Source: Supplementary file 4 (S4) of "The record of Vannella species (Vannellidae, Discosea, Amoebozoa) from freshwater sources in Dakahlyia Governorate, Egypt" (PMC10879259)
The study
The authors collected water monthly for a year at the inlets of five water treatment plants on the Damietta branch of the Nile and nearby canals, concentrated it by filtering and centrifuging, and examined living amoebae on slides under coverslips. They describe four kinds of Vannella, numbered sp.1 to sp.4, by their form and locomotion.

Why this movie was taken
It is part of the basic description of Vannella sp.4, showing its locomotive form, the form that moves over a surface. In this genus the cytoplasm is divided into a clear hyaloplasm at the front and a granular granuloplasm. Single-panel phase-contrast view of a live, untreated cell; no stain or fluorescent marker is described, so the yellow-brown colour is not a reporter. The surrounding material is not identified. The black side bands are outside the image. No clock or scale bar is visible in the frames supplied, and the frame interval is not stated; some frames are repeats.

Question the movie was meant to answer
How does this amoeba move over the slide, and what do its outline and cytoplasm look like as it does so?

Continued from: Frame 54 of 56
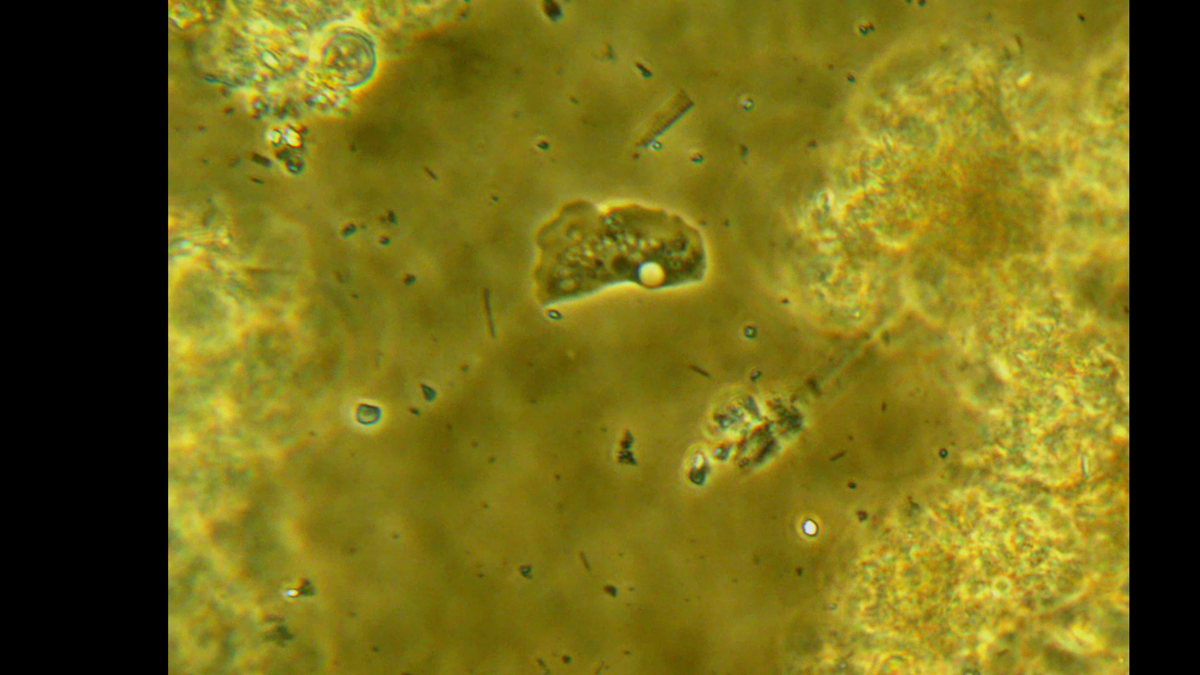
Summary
This Vannella cell glides as a single flattened sheet, with clear hyaloplasm leading and granuloplasm against the rear. From other amoebae, actin assembly probably extends the front, while contraction and adhesion release bring up the rear; the movie shows only the resulting movements. Times are frame numbers, because the real interval is unknown. The 56 frames hold only 13 distinct views, each repeated, so brief events between views are lost.

In frames 1–19 the cell advanced slowly front-first and its rear began to retract unevenly. By frame 31 a broad lobe had formed on the sphere's side; it merged back into the sheet by frame 44. In frames 31–44 the middle of the rear led and the edge became concave, then the sphere-side corner let go. In frames 44–54 the middle of the front nearly stalled and the opposite shoulder protruded. From frame 23 on, the granules steadily caught up with the front.

Overall the front advanced a little over half the starting cell length and the rear about four-fifths, leaving the cell shorter and somewhat wider. Protrusion and retraction were therefore coupled, but loosely.

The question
The movie partly answers it. The amoeba moves by gliding with a broad hyaloplasm in front, shown by its advance past stationary grains between frames 1 and 44. It starts as a rounded fan and becomes a wider half-moon with a scalloped margin and a straight to concave rear (frames 31, 44). The clear band at the middle of the front narrows from about half the cell's length in frame 23 to under two-fifths in frame 54, when granules occupy much of the sheet. No separate subpseudopodia or trailing filaments are visible. Whether the margin was scalloped earlier is uncertain, because focus reached the glass only around frame 23. Speed, absolute size, adhesion and force cannot be determined, and one cell cannot define the species' usual form.

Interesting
The dark particle outpaced the cell between frames 8 and 19, reached the margin, and was later overlapped by the sheet. This could mean forward transport on the upper surface followed by release; surface markers are carried forward on Amoeba proteus (PMC9986612). I am moderately sure of the motion, unsure of the cause. Beads tracked in side view or by confocal, with and without actin inhibitors, would test it.

The bright sphere never emptied, but at steady focus its projected area rose by about a third (frames 23–36), it became two-lobed (40), then it shrank gradually by about 30% (to 54). A slow contractile vacuole, or a soft vacuole flattened and released as the rear arched, would fit; a rigid inclusion would not. In the same study's film of Vannella sp.3, a bright rear sphere vanishes within about one frame and a later one is seen enlarging, so abrupt emptying can be visible in such recordings. I am confident of the size change, unsure of its cause. Longer timed recordings at different osmolarities, plus lipid and endocytic dyes, would distinguish these.

The rear arched before a corner released (frames 31–44), while granules advanced into the sheet throughout frames 23–54 and most clearly as the front stalled. Rear contraction may drive cytoplasm forward faster than the front protrudes. Focus was steady, so I am fairly sure of the order, but less sure of the link. Interference reflection imaging of adhesions, with myosin inhibition, would test it.

